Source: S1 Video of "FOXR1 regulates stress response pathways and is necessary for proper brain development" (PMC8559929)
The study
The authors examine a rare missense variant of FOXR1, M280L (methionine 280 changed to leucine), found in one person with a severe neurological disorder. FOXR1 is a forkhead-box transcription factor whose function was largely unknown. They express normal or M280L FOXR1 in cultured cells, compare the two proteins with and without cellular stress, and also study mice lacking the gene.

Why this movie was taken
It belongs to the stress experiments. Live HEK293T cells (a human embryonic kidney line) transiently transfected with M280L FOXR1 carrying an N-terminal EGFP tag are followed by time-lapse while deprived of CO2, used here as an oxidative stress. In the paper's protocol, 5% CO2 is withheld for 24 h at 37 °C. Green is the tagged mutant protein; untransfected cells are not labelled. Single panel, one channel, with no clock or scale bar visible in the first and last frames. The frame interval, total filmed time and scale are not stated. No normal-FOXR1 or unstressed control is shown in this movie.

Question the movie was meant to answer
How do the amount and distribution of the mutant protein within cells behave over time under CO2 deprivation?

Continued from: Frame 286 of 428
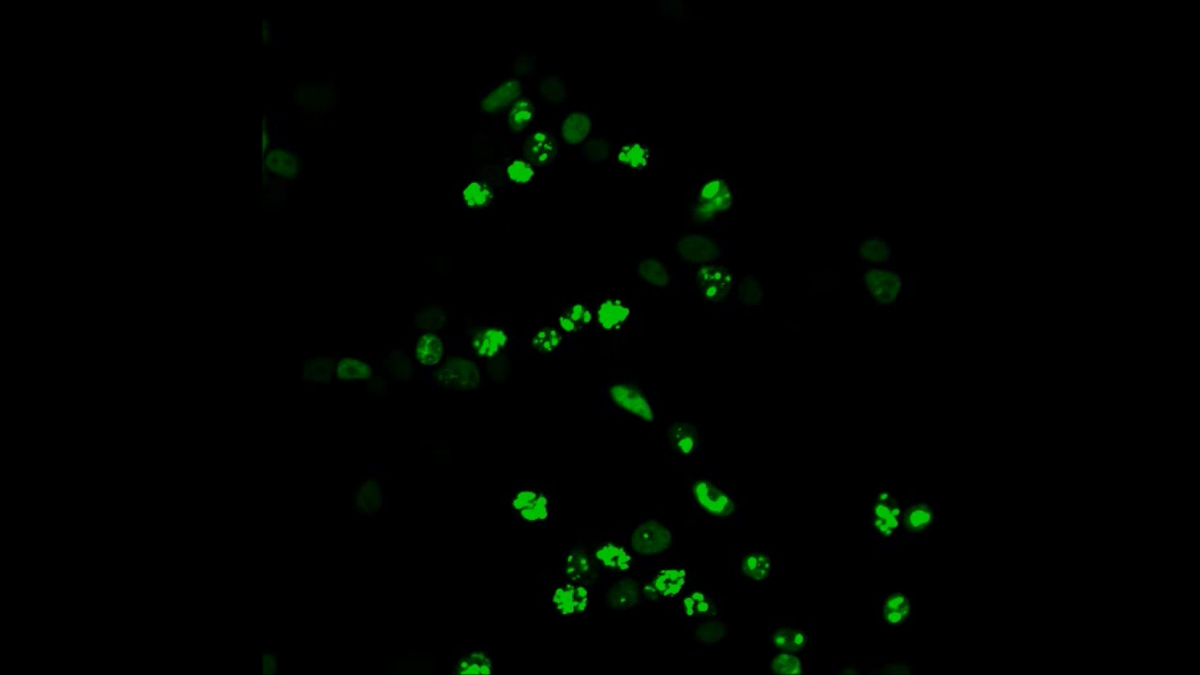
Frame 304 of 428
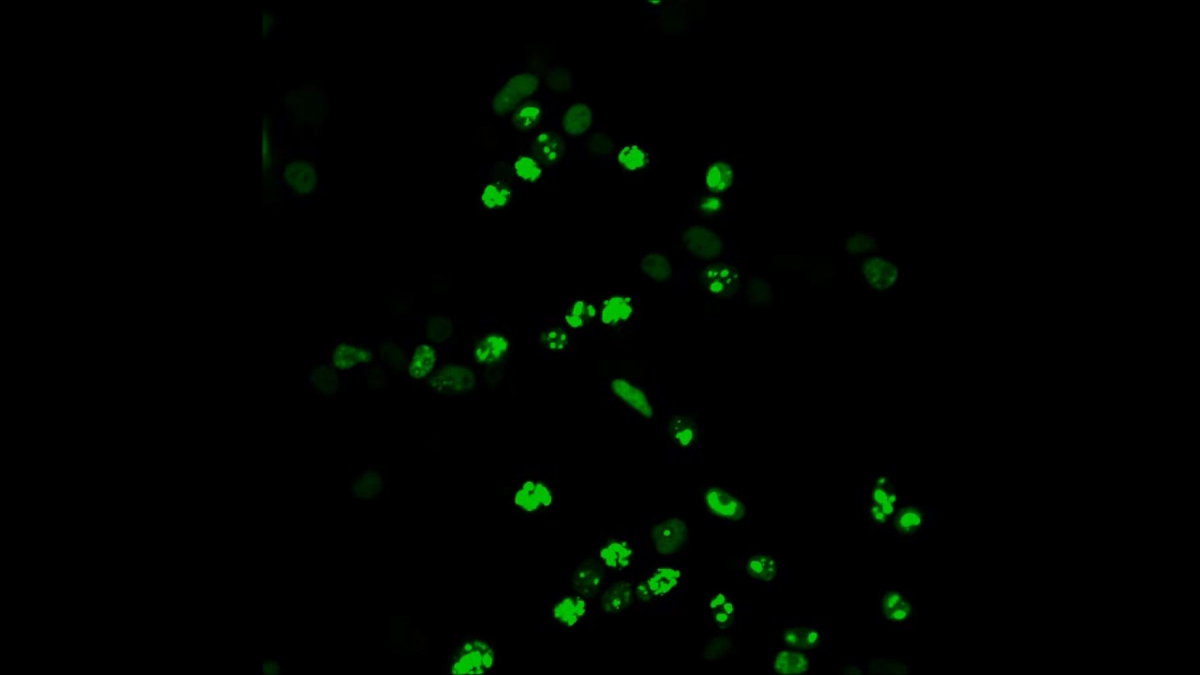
M280L clustering has spread through a nucleus that long held only one focus. This smooth cell in the lower group keeps its single bright spot, gains faint extra ones from about frame 292 and shows several clear ones by 301–304, as expected if new clusters nucleate once the first no longer absorbs enough soluble protein. The large smooth cell above still has one focus in a mostly diffuse pool, and the smooth cell near the top still has none, so timing remains cell-specific. In the left group, a largely smooth cell turns grainy.

The cell beside it that spilled its diffuse signal runs the other way: its foci fall from about seven near frame 288 to about four by 304, while dim signal fills a larger round area around them. This fits dissolution after the nucleus lost its barrier, as in the upper-left cell, though drift through focus could contribute.

The lobed mass left of the lower group closes into one compact body between frames 298 and 301. Fusion fits, but so abrupt a change could also be rotation or a shift in focal plane.

The upper-right pair's lower cell shows a compact body again from about frame 289, brightening by 301, so it had most likely been out of focus, although re-condensation is possible.

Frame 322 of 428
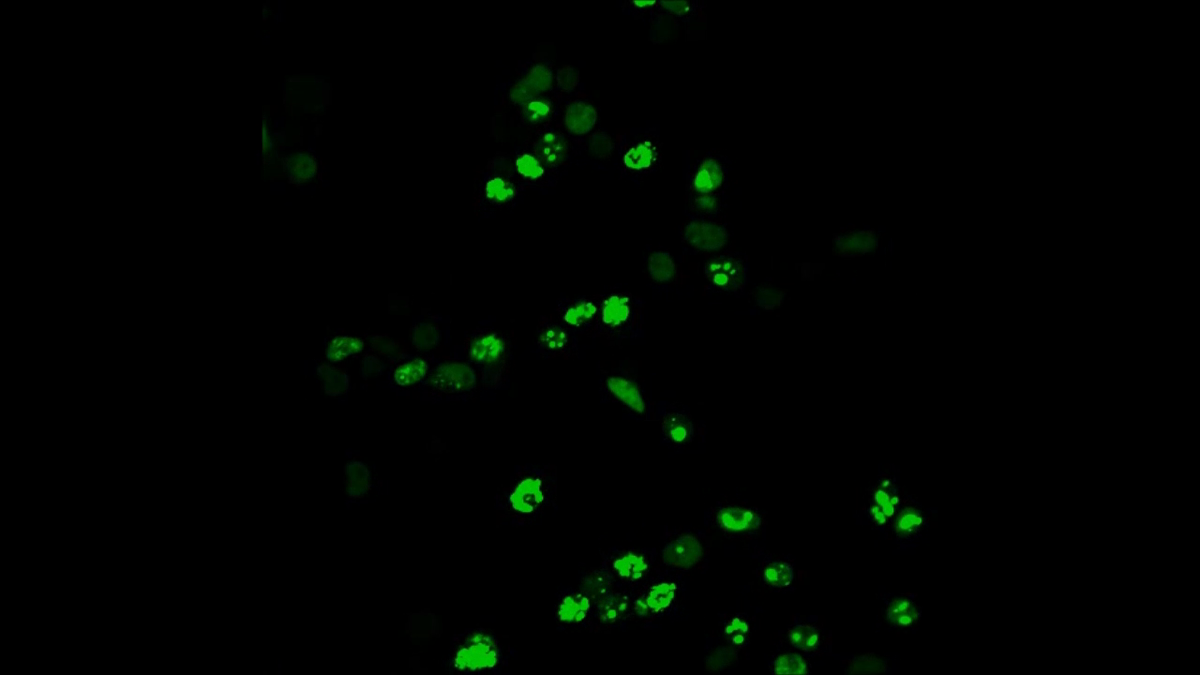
M280L clusters remain able to change shape, and one relaxes toward a sphere. In the cell below the elongated smooth cell mid-field, a notched, two-lobed body rounds up by frames 319-322, with small satellites remaining. That is how joined droplets behave under surface tension, so it strengthens the liquid-like reading, although rotation could contribute.

Left of the lower group, the compact mass opens into a C by about frame 313, then curls into a near-complete ring around a darker space holding a tiny focus. This makes the fusion I suggested at 298-301 less likely: the mass was probably a shell seen from another angle, perhaps wrapped around a nucleolus.

In the lower group, the recently converted nucleus keeps several foci, while the cell that spilled its signal continues to lose them, down to two by 313-322 in an otherwise smooth, dim disc. That favours dissolution, because the disc itself stays in view. The large smooth cell nearby still holds just one focus, and the smooth cell near the top none. At the far right, a grainy cell blurs against its neighbour and vanishes between 316 and 319; so abrupt a loss suggests detachment or leaving focus, and death cannot be shown.

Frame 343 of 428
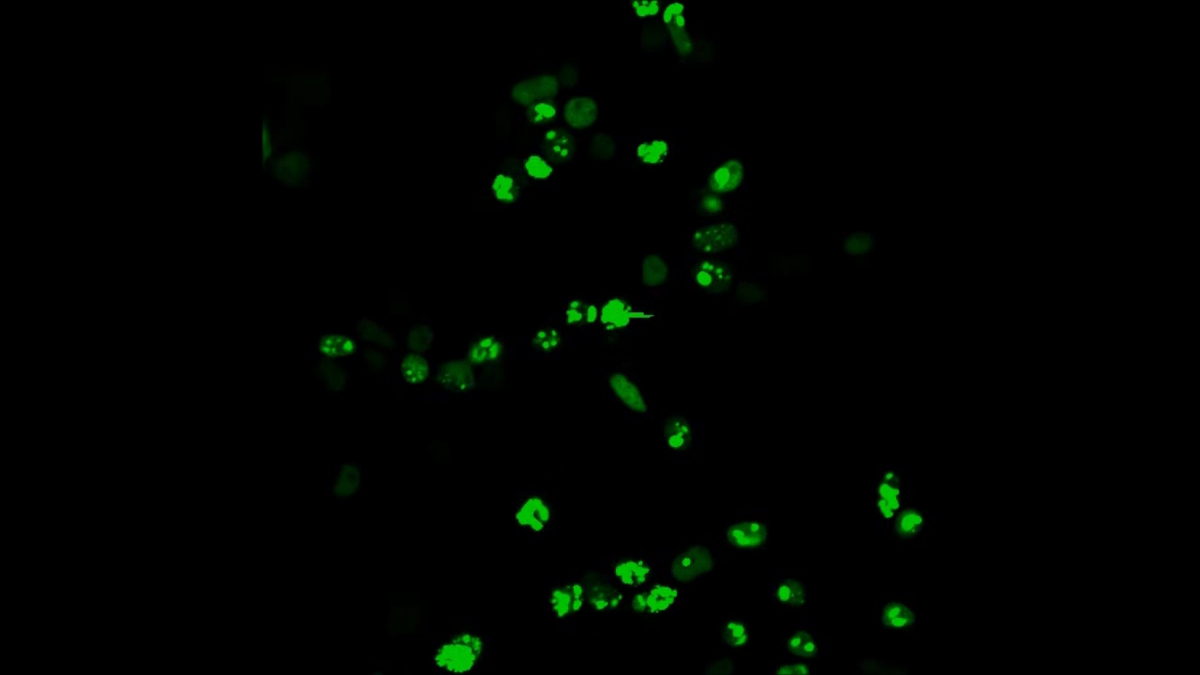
M280L clustering now reaches another nucleus that had stayed nearly smooth: the large dim cell just below the upper-right pair. It turns grainy around frames 329-333 and holds many small foci by 339-343, with diffuse signal still between them, as expected soon after nucleation. The smooth cell near the top remains unclustered at higher signal, and the lower-group cell with one focus still has only one, so timing stays cell-specific. The cell that spilled its signal loses its last foci by about 335, leaving a smooth, dim disc that slips behind its punctate neighbour.

The body below the elongated cell becomes oval again from about frame 333, with larger satellites beside it, at times linked to it. This weakens my surface-tension reading at 319-322, since a changing view could explain both shapes. Similarly, the ring left of the lower group closes into a lobed mass by 325-329, then shows a C at 343, which supports an incomplete shell turning or deforming.

The straight spike beside the bright central cell is probably a signal-saturation artefact, not a protrusion.

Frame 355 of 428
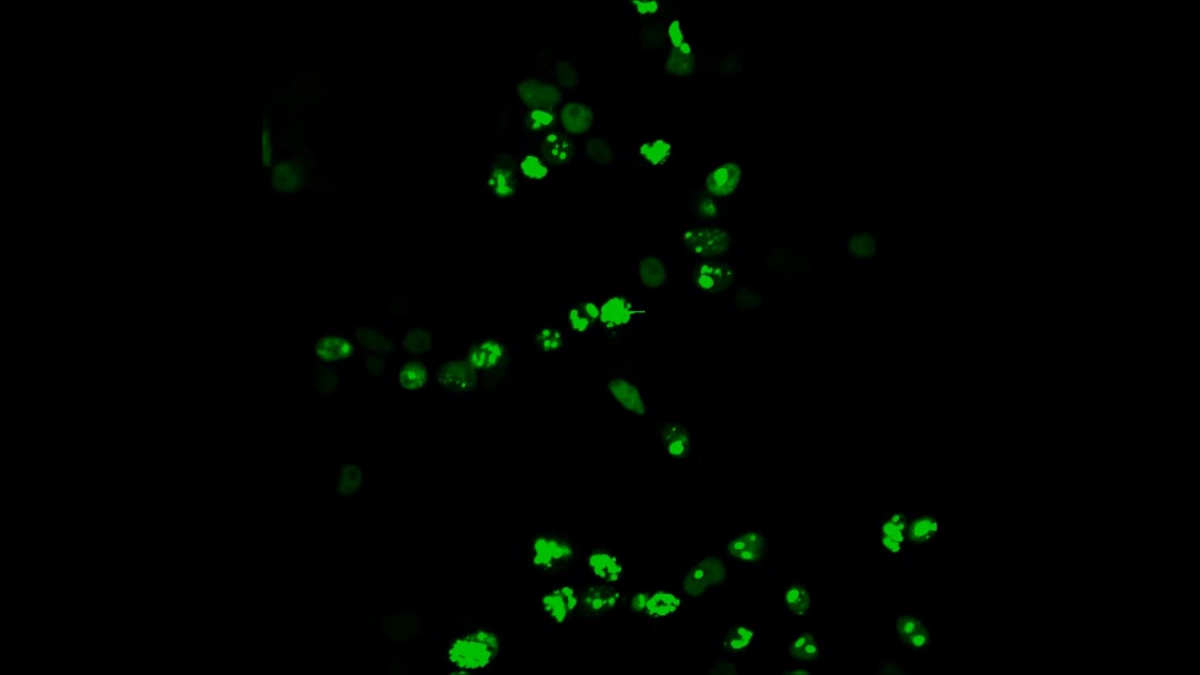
M280L in the large nucleus just below the upper-right pair moves from nucleation into growth. By frame 355 its many fine foci have become fewer, brighter ones while the signal between them stays level, so clusters take up most of the added protein, perhaps with merging. In the left group, a punctate nucleus gathers its signal into one dominant central focus by about 353-355, although a change of focus could add to this. The smooth cell near the top still forms no clear foci, and the lower-group cell still holds one even as its nucleus bends into a bean shape, so timing remains cell-specific.

The C-shaped mass left of the lower group drifts toward that group until 347, then by 349 has jumped closer and appears as solid lobes. Position and shape change together, so the cell probably tumbled as it moved, perhaps by losing some adhesion. This supports my reading of an incomplete shell seen from changing angles, not protein rearranging that fast.

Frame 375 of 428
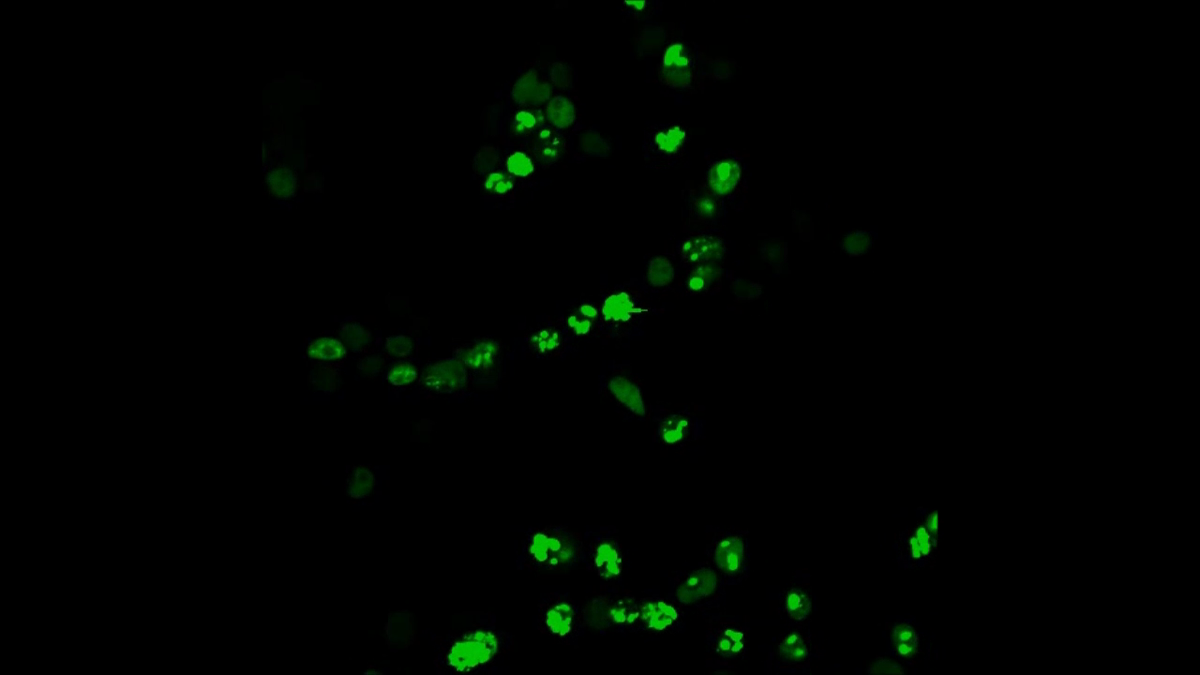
M280L bodies stay linked without quickly becoming round. In the cell below the elongated smooth one, a satellite blurs and sharpens again by about frame 358, already bridged to the main body as it had been before frame 343. The link then lengthens into a hooked shape by 372-375. Because the satellite moves through focus, coalescence in this interval cannot be told from a changing view; the lasting neck suggests viscous or partly solid material, or confinement by nearby chromatin. The converted nucleus at the right of the lower group likewise goes from three main bodies to two, although it also turns.

Its neighbour still holds one focus, and the smooth cell near the top none, so cell-specific resistance persists. In the lower row, a punctate cell shifts right and uncovers a dim, smooth nucleus. This is probably the cell that lost its foci earlier and passed behind it; it has not reformed any, so its clusters had most likely dissolved.

The left group's dominant central focus gives way to several streaks, weakening my reading at 355: that gathering was probably a passing view or focus change.

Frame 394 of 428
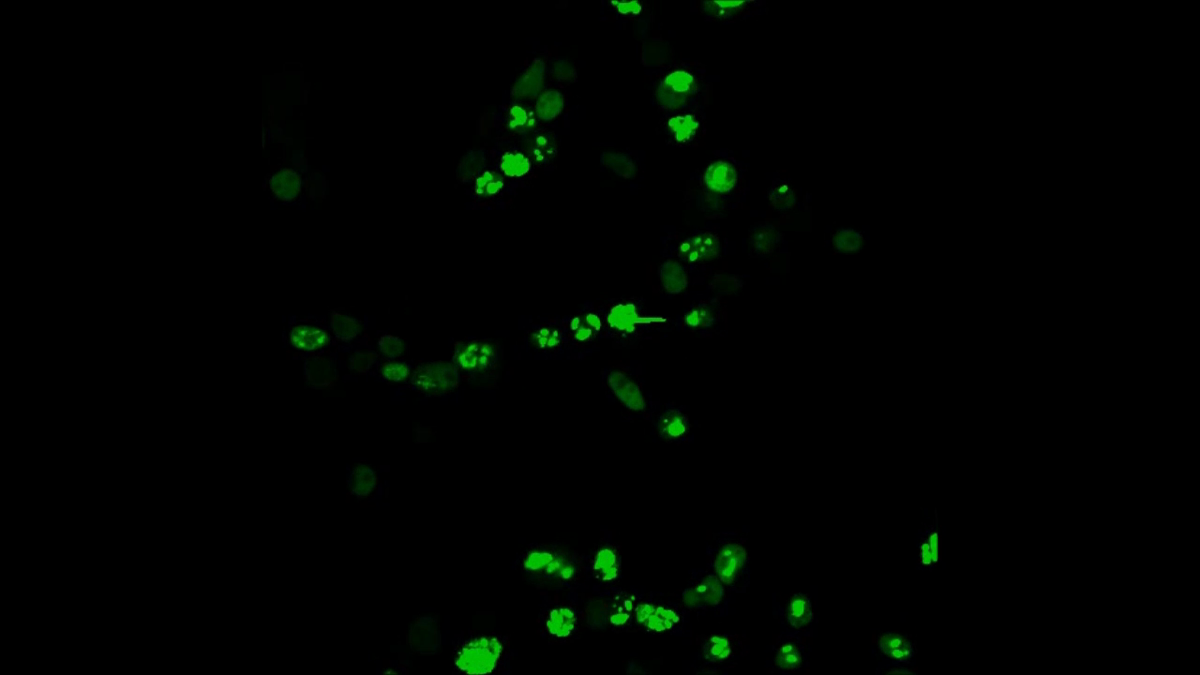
M280L is still coarsening in the nucleus converted around frame 343, just below the upper-right pair: its scattered fine foci become about six larger ones. The signal between them does not fall as the nucleus brightens, so newly made protein probably feeds the foci, perhaps with merging.

A cell beneath it appears to leave and return. Its compact body blurs by frame 378, and the cell is almost gone from 381 to 388. A cell with a similar bright body appears nearby at 391 and moves beside the bright central cell by 394. If they are the same cell, it is loosely attached and drifted out of focus, so abrupt losses elsewhere, including the far-right one at 316-319, need not mean dissolution or death.

The hooked mass below the elongated smooth cell becomes compact only around 391. Slow relaxation after joining is possible, but so late and sudden a change also fits rotation. The smooth cell near the top still has no clear foci, and the lower-group cell keeps its single one.

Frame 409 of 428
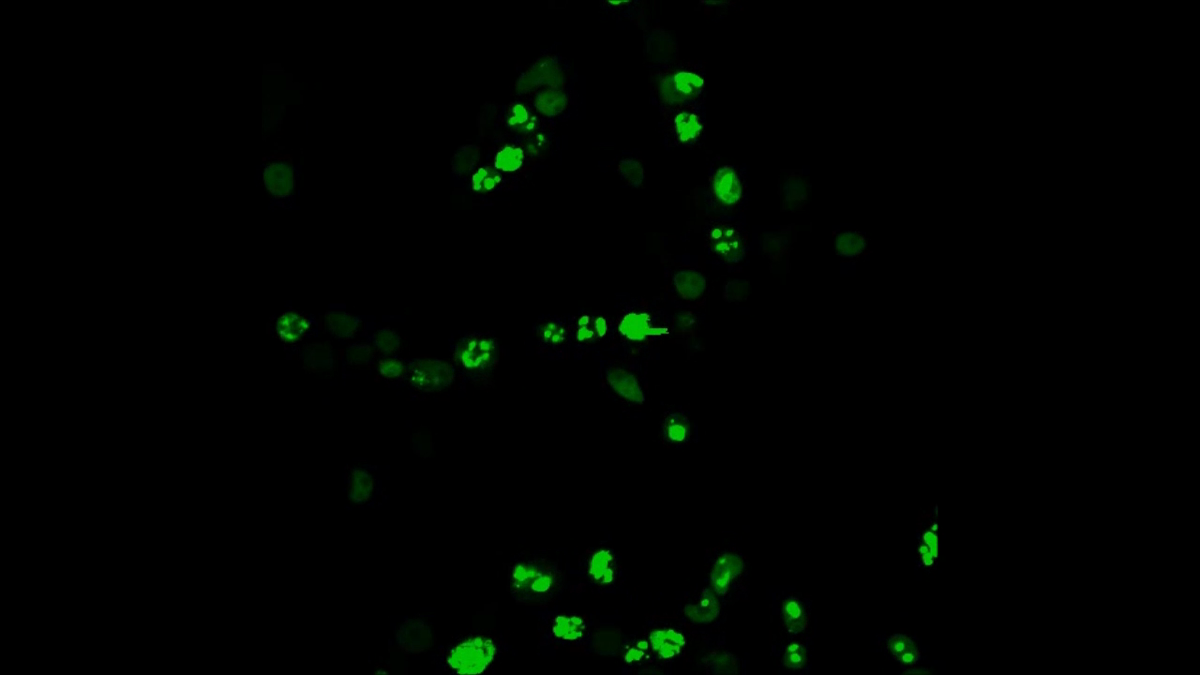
M280L stays clustered in most converted nuclei, with few signs of new nucleation; most changes here probably come from clusters turning with their cells or moving through focus. In the nucleus converted around frame 343, the foci regroup toward one end as the whole nucleus swings from lying flat to upright, so their lower apparent number is not good evidence of fusion. Below the elongated smooth cell, the body I called compact at 391 has opened into lobes by 397-399, is broad and angular at 402-404, then rounds up by 407-409. This reversal favours a changing view, although late coalescence remains possible.

The cell beside the bright central one vanishes by 399 and faintly returns by 409, supporting loose attachment. At the bottom, a nucleus trades lobed clusters for dim, hazy signal between 401 and 409; loss of focus is likelier than dissolution.

The lower-group nucleus bends further, yet keeps one focus, and the smooth cell near the top still has none, so both continue to resist widespread clustering.

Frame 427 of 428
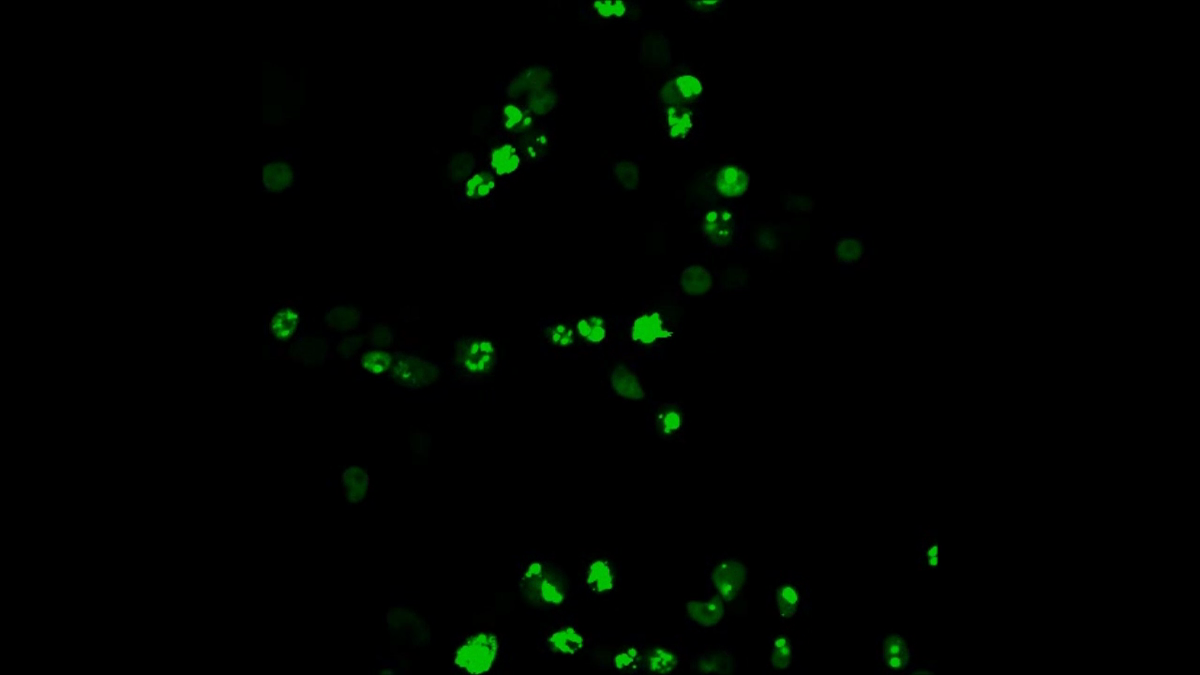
M280L ends the movie in both states: clustered in most strongly expressing nuclei, dispersed in a minority. The smooth cell near the top never forms clear foci and the bent lower-group nucleus keeps one, but the elongated mid-field cell reached this state by another route: it is the bright pair's upper cell, once densely filled and now dim and smooth.

Existing clusters still rearrange. Left of the bright central cell, separate lobes draw together stepwise from about 415 and touch by 424-427, while outlines stay visible; this fits slow joining of viscous bodies, or rotation. In the lower group, the nucleus above the bent one widens as its large bodies shrink to small foci, through dissolution or a changed view.

A punctate cell at far right shows only briefly around 412, and the cell beside the bright central one returns by 418 and is gone by 427, so drift through focus continues.

Overall, M280L accumulates and clusters during CO2 deprivation, but without unstressed or normal-FOXR1 controls the movie cannot separate stress, mutation and overexpression.

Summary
FOXR1 is a forkhead transcription factor, expected to enter the nucleus and bind DNA. Here plasmid-expressed EGFP-M280L fills smooth ovals that are probably nuclei. At frame 1 most visible cells are dim and smooth, but a few bright ones already contain foci. By frame 56 M280L is accumulating: visible cells brighten, more appear, and the central cell goes from smooth to grainy (about frame 38) to punctate. By 110 its foci have grown into lobes while the signal between them stays roughly level, as expected if protein above a saturation level enters clusters. By 165 to 195 most moderately bright cells hold clusters. Later converters repeat the sequence around 230 to 271 and 329 to 355.

Conversion is neither universal nor always lasting. Some cells stay smooth, one long holds a single focus, and a few lose clusters, two of them after their diffuse signal spills beyond the nuclear outline (about 107 to 117 and 279 to 286). After about 355, most changes in established clusters could reflect turning or focus. Variable expression, chance nucleation and chaperone capacity probably explain the differences between cells.

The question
The movie answers this partly. M280L increases in most visible cells: total signal in the field rises roughly tenfold by about frame 220, then levels off, with losses in some cells. Its distribution shifts from diffuse to punctate and lobed within probable nuclei (frames 38 to 110, 230 to 271, 329 to 355), while a minority are diffuse at 427. Brightness is only a rough measure of amount: the brightest clusters are saturated, cells move through focus, and pH may slightly affect EGFP. Without unstressed or normal-FOXR1 controls, and with clusters present at frame 1, the movie cannot show that CO2 deprivation or M280L causes accumulation or clustering; the paper's PMA-stress movies show similar clusters. Missing frame times prevent rates.

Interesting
First, clustering appears reversible, by two routes. The upper-left cell's body dissolves by 207, after the spill, as diffuse signal rises; a lower-left cell loses its foci by 335. Envelope rupture or mitotic breakdown may drive this: a PMA-movie cell spills similarly, then divides, but no division appears here. The bright pair's upper cell, patchy at frame 1 and filled by 195, is smooth and unsaturated by 286 without a spill. Confidence is moderate. A nuclear-envelope marker, then HSP70 inhibition, would test both.

Second, protein level does not set timing alone. Dim cells convert (about 86 and 250) while cells one and a half to two times brighter stay smooth. Confidence is fairly high for the mismatch, low for its cause. Single-cell tracking with calibrated expression and stress or cell-cycle reporters could separate chance from cell state.

Third, clusters curve around low-signal spaces (235, 286, 322), and a focus grows inside one from about 247. Nucleoli may confine or seed them, as they hold other nuclear proteins after heat shock (PMC6570483). Confidence is low to moderate; a nucleolar marker would test this, and FRAP would show whether clusters are liquid or solid.

